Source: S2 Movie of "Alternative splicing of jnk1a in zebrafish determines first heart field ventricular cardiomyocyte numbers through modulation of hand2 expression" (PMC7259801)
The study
Zebrafish carry two copies of the kinase gene JNK1, jnk1a and jnk1b. The authors made CRISPR-Cas9 null mutants of each and asked whether these genes are needed for the heart to form and work.

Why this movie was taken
It is part of a test of heart function at 72 hours post fertilisation (hpf). It shows a live MZjnk1a embryo (maternal zygotic null: no jnk1a from the mother or from its own genome); S1 Movie is the wildtype control. Single panel, dorsal view of the heart, transmitted-light DIC in greyscale, with no fluorescent marker. The embryo was positioned on 1% low melting point agarose containing 0.2% Tricaine (anaesthetic) and filmed on an inverted microscope with a high-speed camera, 640 x 480 pixels, at 127 frames/s. The file has 347 frames, about 2.7 s if every recorded frame was kept (not stated). No clock, scale bar or labels in the frames seen.

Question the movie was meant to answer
How does the heart of this embryo beat, in rate and in the movement of its walls through each cycle?

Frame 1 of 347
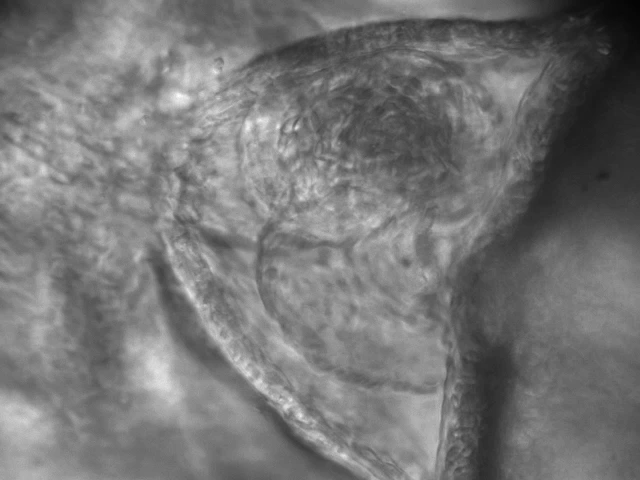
The 72 hpf heart is a two-chambered pump hanging in the fluid-filled pericardial cavity, between the body wall and the yolk. In zebrafish generally, pacemaker cells at the venous inlet start each beat (PMC3473062). The impulse spreads through the thin-walled atrium, is delayed at the atrioventricular canal, then activates the thicker ventricle, which ejects blood through the outflow tract. Endocardial cushions and early valve leaflets at the canal limit backflow. At about 2 to 3 beats per second, this clip should span several cycles.

JNK1 is a stress-activated MAP kinase. This embryo lacks both maternal and zygotic jnk1a, so the film asks whether a heart built without it keeps normal rate, rhythm and wall motion; jnk1b remains and could compensate.

Both chambers are present and lie side by side. The coarsely textured chamber with a dense centre is probably the ventricle, and its neighbour, bounded by a thin, smooth wall, probably the atrium, with the canal somewhere along their shared border. The atrium shows only sparse, blurred red cells while the ventricle is densely packed, as expected if the atrium has recently emptied, but one frame cannot fix the phase of the beat. The clear space around the atrium's free wall is pericardial fluid; whether its volume is normal needs the control.

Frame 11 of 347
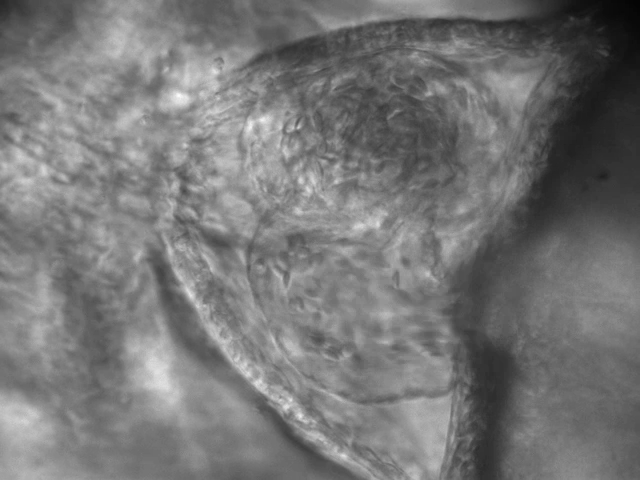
The atrium is filling. Over about 90 ms, its thin free wall moves outward on the side facing the pericardial cavity and at its far end, while the yolk-side boundary also shifts slightly outward. Its relaxed myocardium is probably being stretched by returning venous blood, and the speed of this expansion means the chamber began the clip small.

Red blood cells support this: by the end, those along the yolk side are drawn into streaks by fast motion away from the inlet, whereas cells near the opposite wall are sharp enough to resolve and so are moving more slowly. This fits a jet entering from the sinus venosus and losing speed in the widening chamber, and it strengthens the identification of this chamber as the atrium.

The ventricle's outline changes little and stays close to the pericardial lining, though individual cells in its dense centre become clearer. It shows no sign of emptying yet, so it is probably full and awaiting its own contraction.

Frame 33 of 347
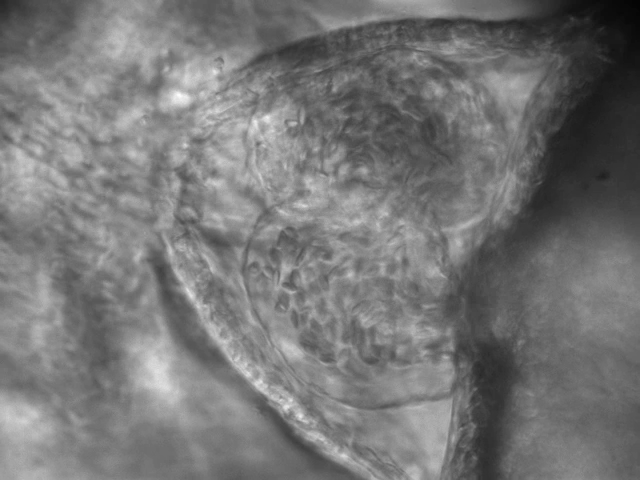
The ventricle contracts and begins to eject while the atrium passes from fast filling to a slow trickle. From about frame 13 the ventricle's blood and its canal-side wall move together toward the head, and from about frame 18 red cells at the head end blur into streaks running toward the presumed outflow tract. By the end its yolk-facing border near the canal is pulling off the pericardial lining as a clear, rounded contour. This fits a shortening wall expelling blood; cells are not followed beyond the ventricle.

The atrium's free wall and far end creep outward only slightly over about 0.2 s. The streaked inflow by the yolk mostly resolves into separate red cells within about 30 ms, and cells packed along the free wall then keep nearly the same positions. Venous inflow has therefore slowed sharply, probably because the stretched atrial wall has nearly equalised pressure with the sinus venosus.

The atrium thus fills while the ventricle empties, the expected alternation between the chambers.

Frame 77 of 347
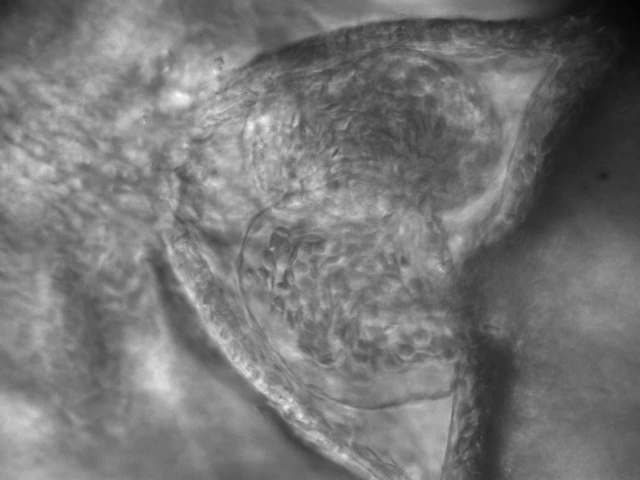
The ventricle finishes contracting, relaxes, and then fills passively through the atrium, with no atrial systole. Until about frame 55 its blood and wall still move toward the head, ejection streaks fade by about frame 48, and the fluid gap beside its yolk-facing border widens, as expected of a chamber losing volume. Its blood then drifts back toward the yolk side as the muscle relaxes.

The atrium acts first as a reservoir and then as a conduit. Venous inflow stalls from about frame 46 to 58, while blood beside the canal shifts slightly away from the ventricle; slight regurgitation or movement of the canal itself could cause that. From about frame 58 inflow resumes and red cells on the canal side drift steadily toward the ventricle, so suction by the relaxing ventricle probably draws them on. Cells along the free wall shift little.

Pale tissue at the presumed canal becomes clearer and may be cushion.

With no atrial contraction for over 0.6 s, this cycle is longer than 2 to 3 beats per second would allow. Tricaine or temperature could slow pacemaking, so this alone does not implicate jnk1a.

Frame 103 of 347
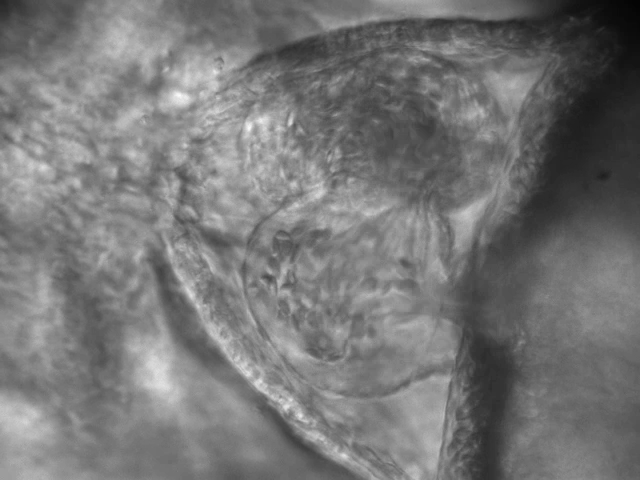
The atrium goes from passive conduit to contraction, probably because a pacemaker impulse from the venous inlet has reached its muscle. For about the first 130 ms its walls barely move, yet red cells on its canal side keep drifting toward the ventricle, continuing passive filling.

The wall beside the inlet pulls in first, from about frame 94. The rest of the far end follows over frames 97–102, and the free wall only at frames 102–103. Activation therefore seems to cross the atrium from the inlet in about 80 ms. Red cells clear from the venous, yolk-side half first and remain packed along the free wall.

The ventricle is probably receiving this blood: red cells near the canal stream toward it, its dense centre darkens there, and the fluid gap on its yolk-facing side narrows, although the pericardial lining also shifts. Folds fanning toward the canal sharpen, perhaps as tissue gathers there. Streaks near the inlet could be backflow or displaced wall.

Sudden jumps show that the file skips frames; counting them, no earlier atrial systole occurred for about 0.8 s, implying fewer than about 75 beats per minute.

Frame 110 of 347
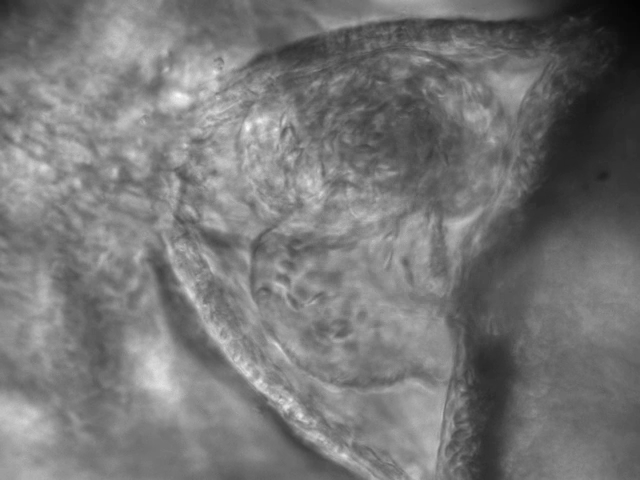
Atrial systole is still under way and is now clearly drawing in the free wall as well as the far end. Over about 55 ms both move steadily inward, and red cells along the free wall shift with it and thin out. The corner beside the inlet, first to contract, reverses from about frame 105 and bulges outward while the rest tightens. Its muscle may be relaxing first, or rising pressure may be pushing it out. The atrium has not yet reached its smallest size, about 150 ms after onset at the inlet.

Near the canal, the fanned folds merge into one thick band beside pale tissue. A small dark body between them lengthens but stays in place, so it is probably a wall or endocardial cell rather than a passing red cell. Gathering atrial muscle or cushion tissue could explain the band.

Red cells sweep toward the canal, and ventricular blood is pushed outward from its canal side in several directions, without inward wall movement, consistent with filling. Streaks at the inlet fade by the end; reflux remains possible but unproven.

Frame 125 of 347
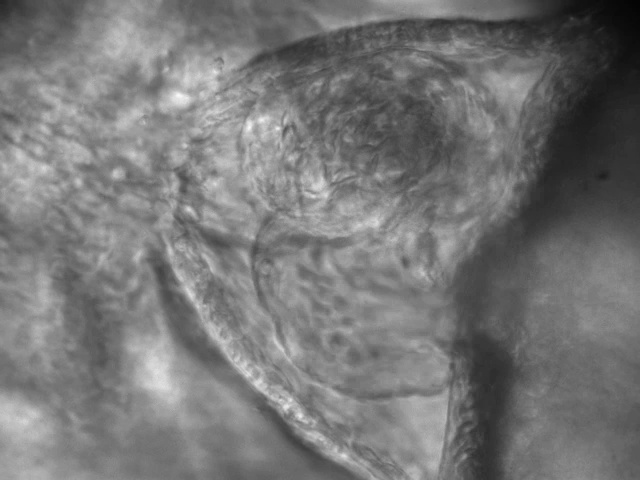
The atrium finishes systole region by region, relaxes and starts refilling. Its far-end wall is innermost at about frames 113–118 and then moves outward, but the free wall keeps pulling in until about frame 118 before it recoils. The last-activated wall is thus the last to relax. The bulge beside the inlet flattens into the outline as the far end recoils. Long streaks aligned with the venous inlet appear at frame 113, before the wall clearly recoils, so they may include late reflux. By frame 125, streaks on the yolk side and distinct cells deeper in the chamber repeat the earlier filling pattern, so venous inflow has probably resumed.

The ventricle is probably full and not yet in systole: its yolk-side fluid gap is nearly closed, its outline meets the pericardial lining, and its blood shows no movement toward the head. Its dense core becomes more compact with fine folds around it, as inflow ends. This quiet interval fits the conduction delay at the canal.

At the canal, the thick band shortens and blurs while the small dark body stays beside it, supporting a wall cell.

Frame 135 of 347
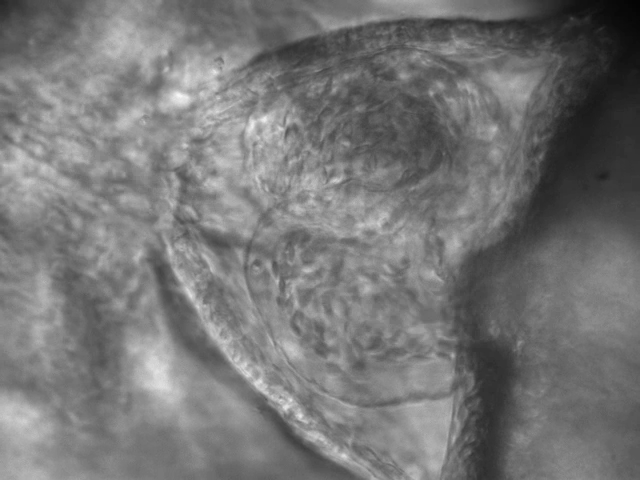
The atrium fills rapidly as the ventricle begins to contract. Over about 90 ms the atrial free wall and far end move outward, and red cells spread from the venous inlet through the chamber. They are streaked beside the yolk until about frame 128. By frame 130 most are individually visible and arranged in curved rows, with a dense rim toward the free wall, so inflow is probably slowing and turning as it meets that wall. The clear strip at the far end could be plasma outside the jet, or sloping wall; it cannot be assigned to cardiac jelly here.

The ventricle turns at about frame 130: its blood and canal-side wall start moving toward the head, and red cells at the head end begin to stir by about frame 133, so ejection is starting. Its contraction comes about 0.35 s after the atrial inlet wall first moved, including atrial systole and the canal delay, so atrial contraction leads to ventricular contraction here.

The filling stage and the ventricular onset each repeat after about 1.0 s once skipped frames are counted, or roughly 60 beats per minute.

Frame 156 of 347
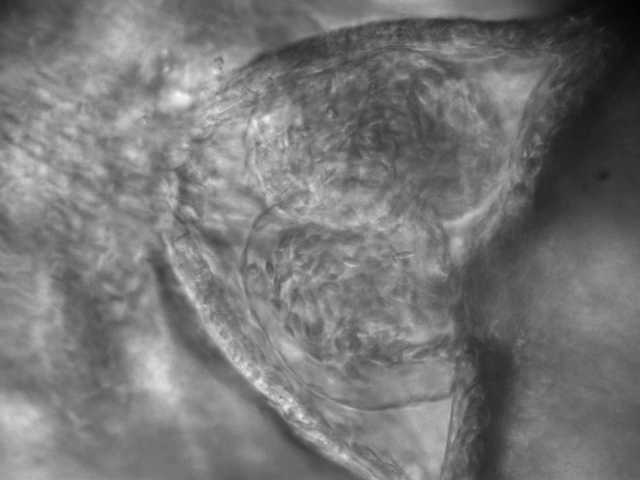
The ventricle ejects throughout this interval while the atrium moves from rapid filling into its holding phase. Red cells at the ventricle's head end stream toward the presumed outflow tract and blur, fastest at about frames 134–152, and the blood core and canal-side wall shift the same way. From about frame 145 the yolk-facing border separates from the pericardial lining, opening a fluid gap and a clear, rounded contour, as expected of a chamber that is losing volume. Its blood core loses its sharp edge as it empties; relaxation is not yet visible.

The atrium's free wall and far end creep outward only slightly over these 0.2 s. Inflow streaks near the inlet persist to about frame 145, then give way to distinct red cells, as expected when the stretched chamber comes close to venous pressure.

Two small elongated bodies near the canal stay put as blood moves around them, so they are probably endocardial or wall cells.

The ventricular contour returns about 1.0 s after its first appearance, counting skipped frames.

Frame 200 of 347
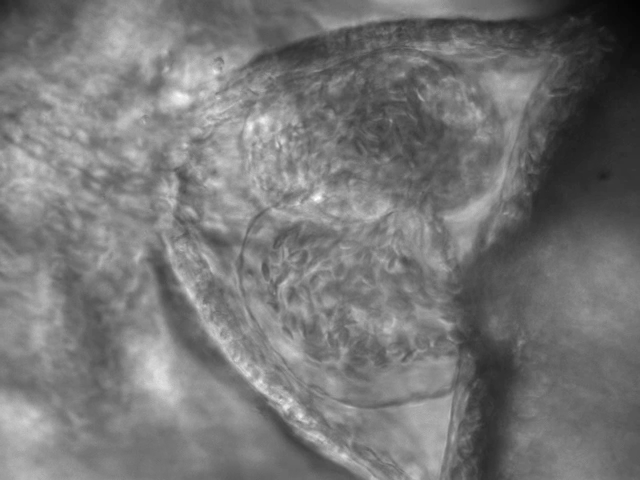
The ventricle ends systole and fills passively through a resting atrium. Its contraction finishes at about frames 165–168, having lasted about 0.35–0.4 s. Just before that, at about frames 158–165, venous inflow stalls and blood beside the canal shifts slightly back, by minor regurgitation or canal movement. The ventricle's blood then drifts back toward its yolk side as the wall relaxes. Venous inflow resumes at a slow, steady pace, and red cells on the atrium's canal side move toward the ventricle until the end. The relaxing ventricle is probably drawing blood through the atrium.

The atrium's free wall creeps outward and cells along it barely shift. The ventricle's fluid gap is widest near frame 170 and then slightly shrinks, in keeping with slow filling.

At the canal, one elongated body disappears after about frame 178, as pale, fanned tissue and a small dark body become clearer. This fits cushion or wall tissue moving through focus, although my wall-cell reading of that elongated body is now less secure.

The last atrial systole began near frame 94, so this interval is at least 0.83 s, and nearer 1.0 s with skipped frames counted.

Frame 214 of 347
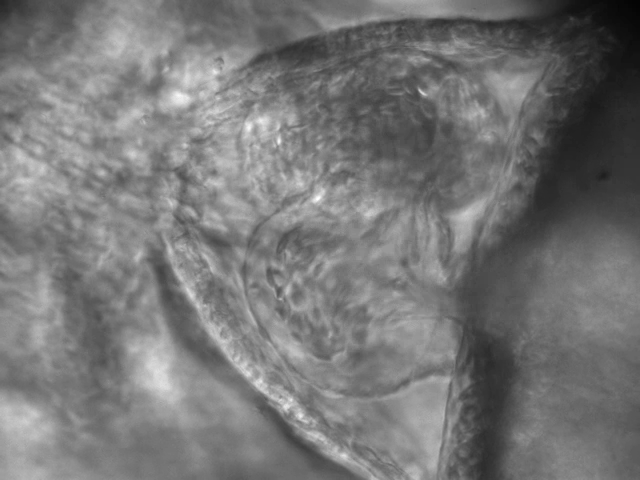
The next pacemaker impulse has probably reached the atrium, and a second atrial systole spreads across it. The wall beside the inlet starts to pull in at about frame 200 and is fully drawn in by frame 213. The rest of the far end follows over frames 205–211, and the free wall only from about frame 212. Contraction thus takes about 90 ms to cross the chamber from the inlet, as in the previous beat. By frame 214 the far end is puckered. Red cells leave the yolk-side half within about 40 ms and stay clustered toward the free wall. Fine streaks converging on the inlet could be reflux or folded wall; flow direction is unresolved.

The ventricle is probably filling: red cells near the canal accelerate toward it, its blood core becomes darker and sharper-edged, and its yolk-side fluid gap narrows. Folds at the canal separate into distinct bands, probably as tissue gathers.

Inlet contractions began near frames 94 and 200. The 106 recorded frames would be 0.83 s, but frames are skipped between them, and counting those gives about 0.98 s, close to 61 beats per minute. Pacing is slow, with Tricaine still a possible cause.

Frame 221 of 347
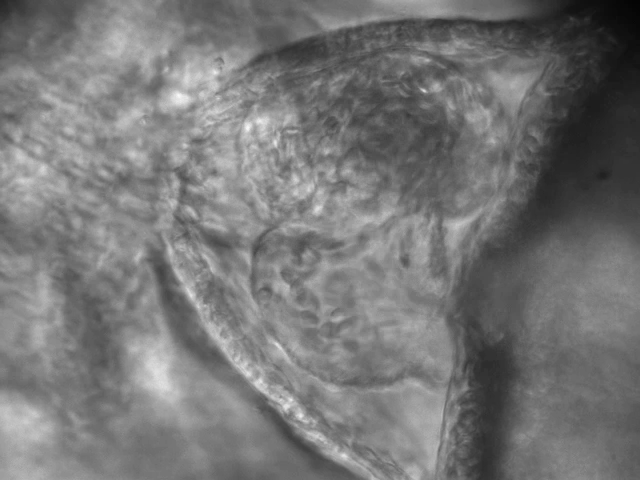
Atrial systole continues, and the contraction now draws in the free wall along with the far end. Over about 55 ms both move steadily inward, and the red cells clustered beside the free wall separate and thin out as blood leaves. The corner beside the inlet instead bulges outward from about frame 215 while the rest shortens, as in the previous systole, so early relaxation or pressure on that wall is a regular part of the beat.

The ventricle is probably filling: its yolk-side edge moves outward, nearly closing the fluid gap, and its blood core loosens into a coarser texture as blood is pushed away from its canal side, though no single cell is followed across the canal.

At the canal the separate folds merge into one thick band by about frame 219, and the small dark body lengthens beside it without being carried away. Its return at the same place and phase strengthens the reading of attached wall or endocardial tissue. The fine line at the inlet holds its position, then fades, favouring folded wall, though reflux remains possible.

This stage recurs about 1.0 s later once skipped frames are counted, supporting regular pacing.

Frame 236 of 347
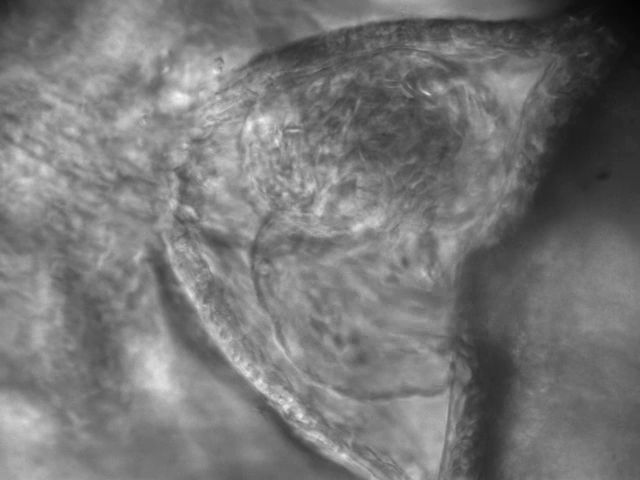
The atrium completes its second systole, relaxes and begins to refill. Red cells beside the free wall thin out until about frame 226, leaving few in focus and exposing a small round body that stays at the wall, probably an endocardial or muscle cell, or a trapped blood cell. The far-end wall is innermost near frames 223–229 and then recoils, while the free wall pulls in until about frame 228. Its puckers and the bulge beside the inlet flatten as muscle tension falls. At frames 227–231 red cells seem to sweep from mid-atrium toward the inlet, so a little late reflux is likely. Stronger streaks at frames 233–236, with cells reappearing deeper in the chamber, fit resumed filling.

The ventricle is probably full and not yet in systole: its outline meets the pericardial lining, folds sharpen around its blood core, and no blood moves toward the head. The canal's thick band shortens while the dark body stays beside it, as in the previous beat.

From the first inlet movement to the last free-wall shortening, atrial systole takes about 0.24 s of a cycle near 1.0 s, so most of the slow cycle is spent outside atrial contraction.

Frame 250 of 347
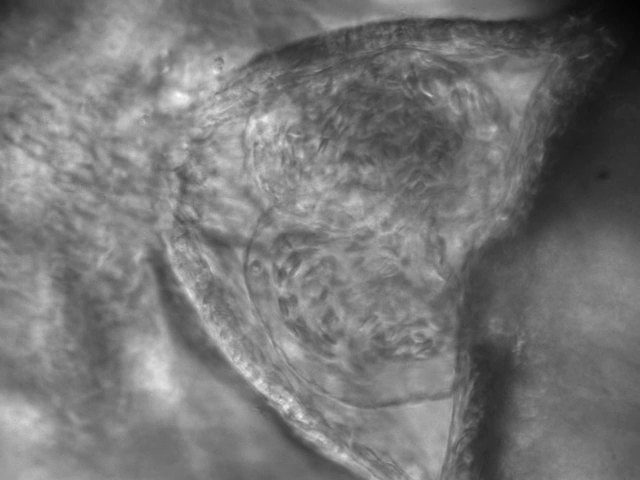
The atrium is in rapid filling again, and inflow is already slowing, as the ventricle starts its next contraction. Over about 110 ms the atrium's relaxed free wall and far end move outward, mostly by frame 243, as returning venous blood stretches them. Red cells are streaked from the inlet across the chamber at frame 236. Cells deeper in the atrium resolve first, and by about frame 243 they lie in curved rows beside the free wall, consistent with a jet that turns and loses speed there. Cells near the inlet remain blurred slightly longer, then sharpen by frames 248–250.

The small round body travels outward with the free wall while blood rearranges beside it, so it is probably an attached endocardial or muscle cell rather than the trapped blood cell I also considered.

The ventricle begins systole at about frame 241: its blood and canal-side wall move toward the head, and from about frame 245 red cells at the head end stream toward the presumed outflow tract. Ejection therefore starts as atrial filling slows. Incoming blood again obscures the dark body at the canal.

The ventricular onset recurs after about 1.0 s, counting skipped frames.

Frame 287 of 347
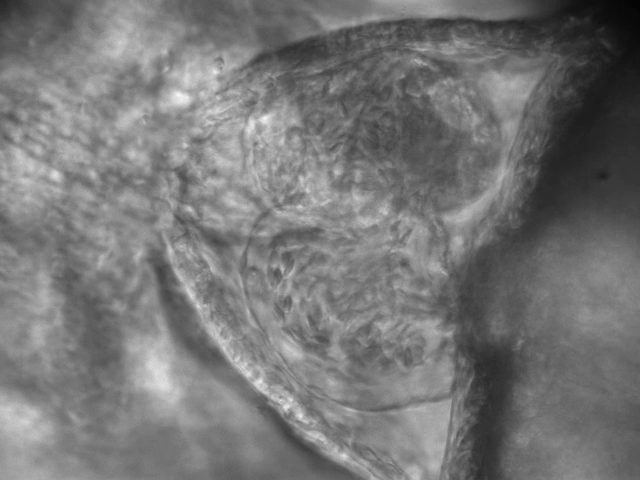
The ventricle ejects through most of this interval while the atrium holds its blood. Red cells at the ventricle's head end stream toward the presumed outflow tract until about frame 277, and its blood and canal-side wall keep moving headward, more slowly, to the end. From about frame 258 its yolk-facing border draws away from the pericardial lining, and the gap widens through frame 287, as expected of a chamber emptying over nearly 0.4 s. Its blood core spreads almost to that border while the paler zone there disappears, so the core's size is a poor guide to chamber volume.

The atrium changes from rapid filling to holding: over about 0.3 s its free wall and far end creep outward only slightly, and packed red cells beside the free wall shift little, as expected when the stretched chamber nears venous pressure. Inflow at the inlet almost stops after about frame 275.

Beside the canal, pale tissue and slender bodies mostly stay in place while blood rearranges, favouring cushion or wall. At about frames 278–285 blood beside them shifts briefly away from the ventricle; slight regurgitation or recoil of the canal could explain it.

The ventricular gap reopens about 1.0 s after its previous opening, supporting slow, regular beating.

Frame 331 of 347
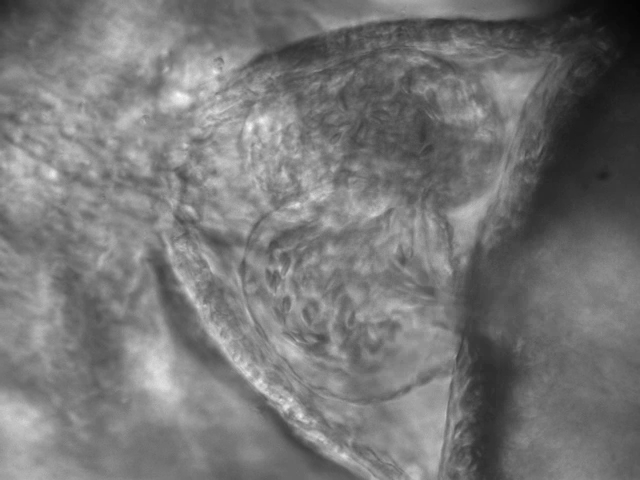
The ventricle relaxes and fills passively, and then a third atrial systole starts, probably triggered by the next pacemaker impulse. From about frame 290 the ventricle's blood drifts back toward its yolk side. From about frame 292 slow venous inflow resumes and red cells on the atrium's canal side move steadily toward the ventricle, repeating the conduit phase of the earlier cycles. The atrial walls stay nearly still and red cells beside the free wall hold their places.

The atrial wall beside the inlet pulls in from about frame 324, the rest of the far end by frame 331, and the free wall has hardly begun. Red cells have largely left the yolk-side half but remain near the free wall, the same regional order as before.

The ventricle's core darkens and its yolk-side gap narrows, though the pericardial lining shifts too. Folds fan out at the canal, and the small dark body is again visible among them, favouring attached tissue.

Inlet onsets near frames 94, 200 and 324 are 106 and 124 recorded frames apart. Counting skipped frames makes them nearly equal, about 0.98 and 1.03 s, or 58–61 beats per minute. Pacing is slow but regular here; whether losing jnk1a matters still requires the wildtype comparison.

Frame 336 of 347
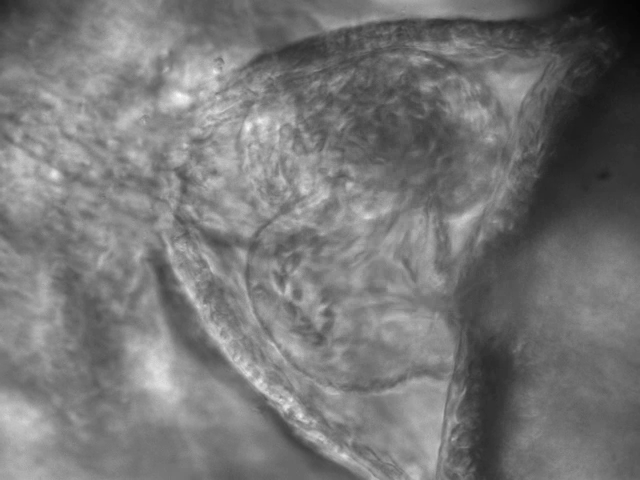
Atrial systole enters its emptying phase, as contraction draws in the free wall as well as the far end. Over about 55 ms, counting skipped frames, both walls move inward and the far end stays puckered. The corner beside the inlet has already reached its innermost position and is starting to move outward. Red cells thin out until mainly a cluster beside the free wall remains sharp. In mid-atrium, blood blurs into streaks slanting toward the canal, as expected if the squeezed chamber is driving it into the ventricle, though no cell can be followed across.

The ventricle's blood is pushed outward from its canal side and its yolk-side edge begins to move out, which fits filling rather than ejection.

At the canal, the separate folds draw together into a thicker band, while the small dark body rounds up and then lengthens without being swept away. A third repeat of this behaviour in systole makes attached endocardial or wall tissue more likely than a blood cell. Fine lines converging on the inlet flatten and blur; folded wall or slight reflux could explain them.

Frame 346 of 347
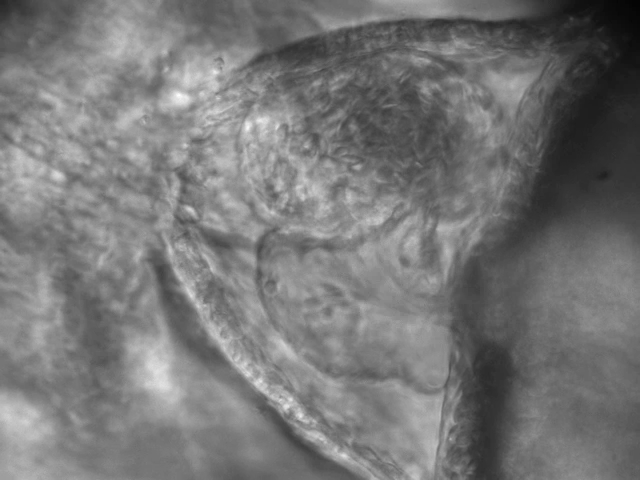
The atrium nears the end of its third systole as the ventricle fills. Over about 80 ms the free wall moves inward and red cells thin out to a small, blurred mid-chamber group. The far end next to the inlet instead bulges outward, while the rest is still drawn in. The same reversal occurred in both earlier systoles, so it belongs to the normal sequence of this heart's beat. Probably the inlet muscle, first to contract, is relaxing first, although the ongoing squeeze could also push that corner out.

The ventricle's atrial-facing border swells toward the emptying atrium and its yolk-side fluid gap closes, clear support for blood transfer, though no cell is tracked across. The canal's dark body rounds up but stays in place.

The small round body is again exposed at the free wall at the same stage of systole as in the previous beat, which favours a wall cell.

The ventricle has not yet begun its next contraction, so the sequence so far is a slow, regular alternation: atrial systole, a short delay, ventricular ejection, then passive filling. Only the wildtype comparison can test jnk1a's role.

